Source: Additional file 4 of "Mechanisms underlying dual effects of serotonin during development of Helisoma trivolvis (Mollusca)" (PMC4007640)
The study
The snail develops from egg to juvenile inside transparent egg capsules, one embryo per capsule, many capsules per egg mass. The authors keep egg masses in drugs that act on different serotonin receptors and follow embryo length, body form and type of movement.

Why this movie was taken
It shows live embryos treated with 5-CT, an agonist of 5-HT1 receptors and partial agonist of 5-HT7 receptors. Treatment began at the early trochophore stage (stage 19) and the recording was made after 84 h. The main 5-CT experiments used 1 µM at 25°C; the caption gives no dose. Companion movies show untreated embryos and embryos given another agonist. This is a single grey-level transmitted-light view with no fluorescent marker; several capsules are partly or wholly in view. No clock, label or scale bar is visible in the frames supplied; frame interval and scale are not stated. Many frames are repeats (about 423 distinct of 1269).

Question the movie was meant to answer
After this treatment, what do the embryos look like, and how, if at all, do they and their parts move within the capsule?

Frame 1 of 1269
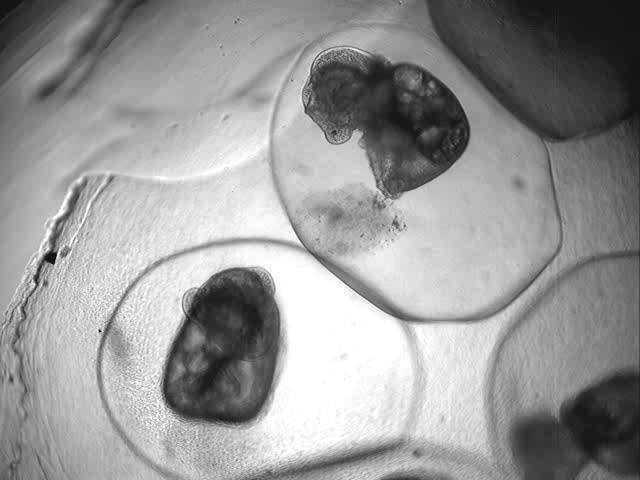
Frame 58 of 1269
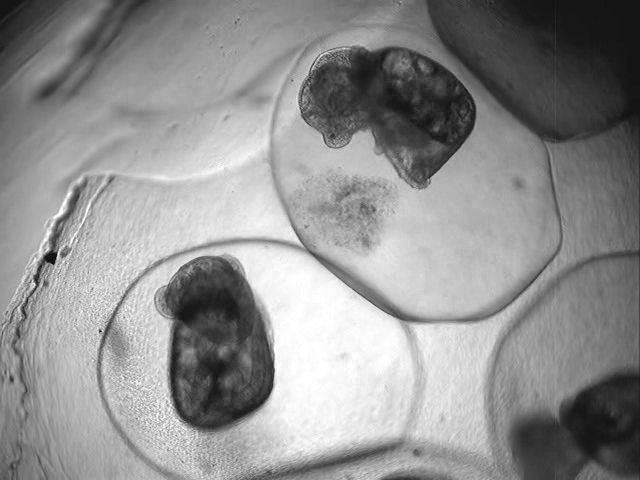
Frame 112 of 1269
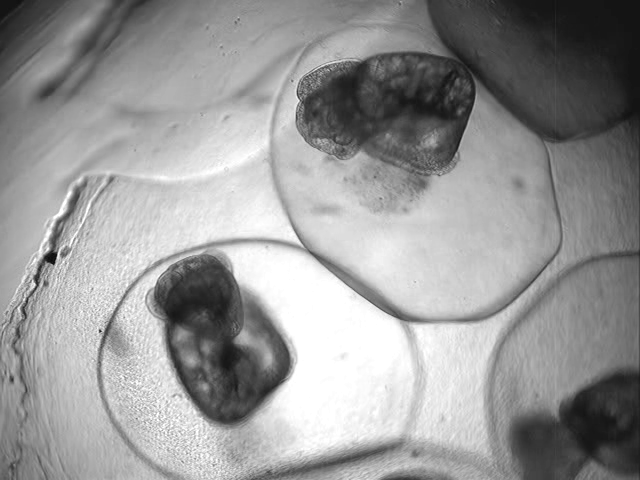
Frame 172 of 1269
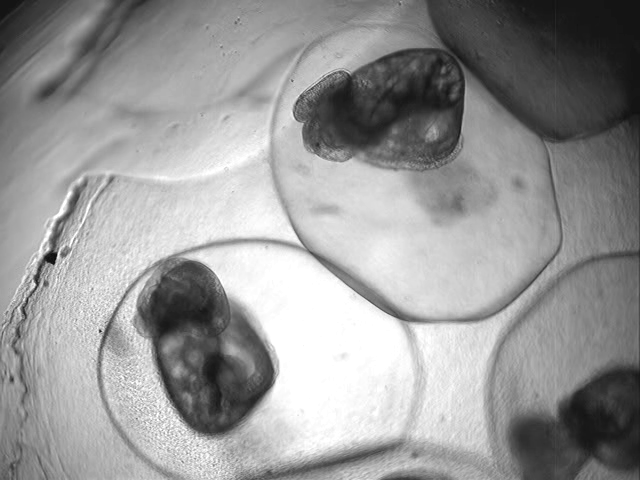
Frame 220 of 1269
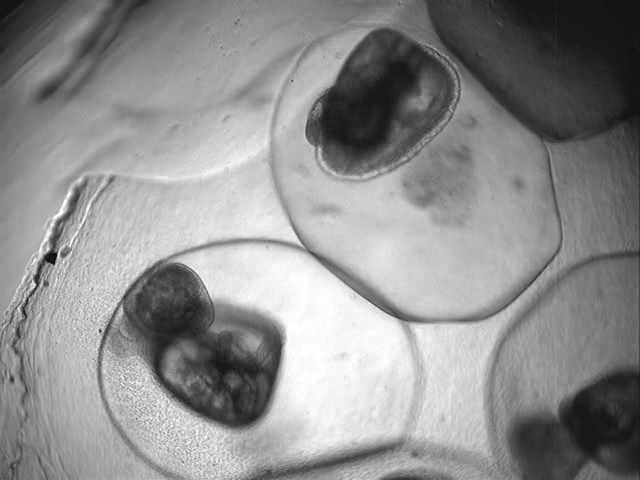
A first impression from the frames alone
The upper embryo and its cloud make one full circuit together, then the embryo parks close to its starting pose for the rest of the movie. Seen: the visceral mass points right (1), swings up (220), passes end-on (256–295), reappears below (322–337) and is back at the right by 394–435. Over the same span the cloud goes from below the embryo to its right (172–220), above it (295–337), its left (361) and back below left (394–435), turning in the same sense. From about 435 to 1267 the head-foot hardly leaves its place, the visceral mass only swings over a limited arc, and the cloud no longer circles the embryo. The notes describe the pieces but not this closed circuit or the single switch. Inference: this could be a change from cilia-dominated rotation to an anchored, muscle-dominated mode in one animal, caught within one recording under 5-CT. A chance halt, or the head-foot catching on the wall, would look similar. Established: normal Helisoma embryos pass from ciliary rotation to gliding during development, but embryos near that stage may alternate between the two.

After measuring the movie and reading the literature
Creeping snail embryo turns once, then stays put
In one of two drug-treated snail embryos filmed together, the animal tips over and comes back to nearly its starting pose while a particle cloud goes round it, then mostly holds its place; both untreated embryos measured in a film of gliding also turn and pause, so turning and settling do not need the drug, although neither untreated embryo repeats the exact sequence.

What could not be tested comes first: whether the foot touches the wall, what force drives the turn, and whether it recurs in other 5-CT embryos. The evidence is one event in one of two embryos in one untimed movie.

The turn is largely real. The head-to-viscera axis goes from -33 to +31 degrees by frame 220, is lost end-on, returns at -149 by 322 and reaches -45 by 394. Flow gives 222 degrees net up to frame 434 and 39 degrees afterwards, with the rate changing at 382. About half the turn passes through the line of sight, so it is a tip-over and not a tracked planar circuit. The cloud travels about 340 degrees by 394, continues another 100 to frame 724 and then reverses, so body and cloud do not switch together. The sibling below shows no such switch.

Is it a change of mode? Both swimming embryos, one untreated and one RS67333-treated, circle the capsule (895 and 401 degrees) and rotate wholly in one sense. The 5-CT embryo does not circle (-31 degrees), its rotation is uneven, and in the fast part its viscera swing about a nearly still head. That resembles pivoting on the foot; contact itself is not seen.

Both untreated embryos measured in the gliding movie turn and pause. The central one is settled, tips over by about 104 degrees at frames 1016-1356 and settles again. Its neighbour turns in both senses with pauses, and particles change sides around it. Turning and settling thus need no 5-CT. Neither control reproduces the exact sequence.

Some measurements go the other way. The 5-CT turn is about twice the central control's largest, and 88% of it is in one sense, nearer to swimmers. The head also moves about half a body length while hidden. A short release and re-attachment therefore remains possible, and I raised its probability to about a quarter. It would soften the paper's statement that 5-CT embryos showed no rotational swimming.

The paper classes this movie as gliding by stage-27 embryos and says stage-26 controls alternate gliding and swimming. The individual path is not in the passages I read or in Figure 2. I judge this most likely an ordinary reorientation during creeping; a timed side view of foot contact in 5-CT and vehicle siblings would decide.

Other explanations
(a) Brief detachment, a short free turn and re-attachment: ~27%. For: hidden interval and ~70 px head shift; turn size and one-sense share near those of swimmers; paper says stage-26 controls sometimes detach and swim. Against: no orbit; uneven rate; head nearly still from 322 to 394; paper says 5-CT embryos showed no rotational swimming. Foot contact untested.
(b) One-way cilia-to-muscle mode change, or a 5-CT effect on mode: ~5%. For: a clear drop in body rotation at 382 and no return to turning by the end of this one movie. Against: 0 of 1 sibling measured switches; 2 of 2 control gliders turn and pause without the drug; the cloud continues past 435. Driving force untested.
(c) Head-foot caught mechanically on the wall: ~3%. For: head stays put after 394. Not separable from attachment here.
(d) Stage movement, splice or refocus making the turn: <1%. For: whole-field blips at 304 and 328. Against: drift at most 2.9 px and neighbour motion continuous.

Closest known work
Nearest: PMC4007640 itself (opened): same movie, reports creeping in 5-CT embryos and alternation of gliding and swimming in controls. Left as new: only the trajectory of one embryo (a near-closed turn followed by settling) and of its cloud. PMC11942300 (passages opened): Lymnaea stagnalis veliger rotation speed rises with parental serotonin precursor; an earlier stage, no 5-CT and, in the passages read, no gliding or settling. Other hits from seven searches were screened by title and opening only; none described turning during late-stage creeping, which is weak evidence of absence.

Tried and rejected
First automatic segmentation used a wrong capsule outline and misplaced the cloud. The corrected one still failed for the cloud in several frames, e.g. 256 and 322, so cloud and axis were marked by hand on 31 and 26 frames; embryo centroids are automatic. Unwrapping the axis across the end-on gap is ambiguous and was not used to claim a full planar turn. The joint flow job on three movies returned nothing and was rerun singly. Rotation statistics alone do not separate gliding from swimming for this event: one-sense share and turn size point towards swimming, unevenness and orbit towards gliding. Flow for the file 1 neighbour is approximate because the embryo is dark and partly leaves the mask; frames were viewed as a check. Frame intervals are unknown, so rates are not compared in real time.

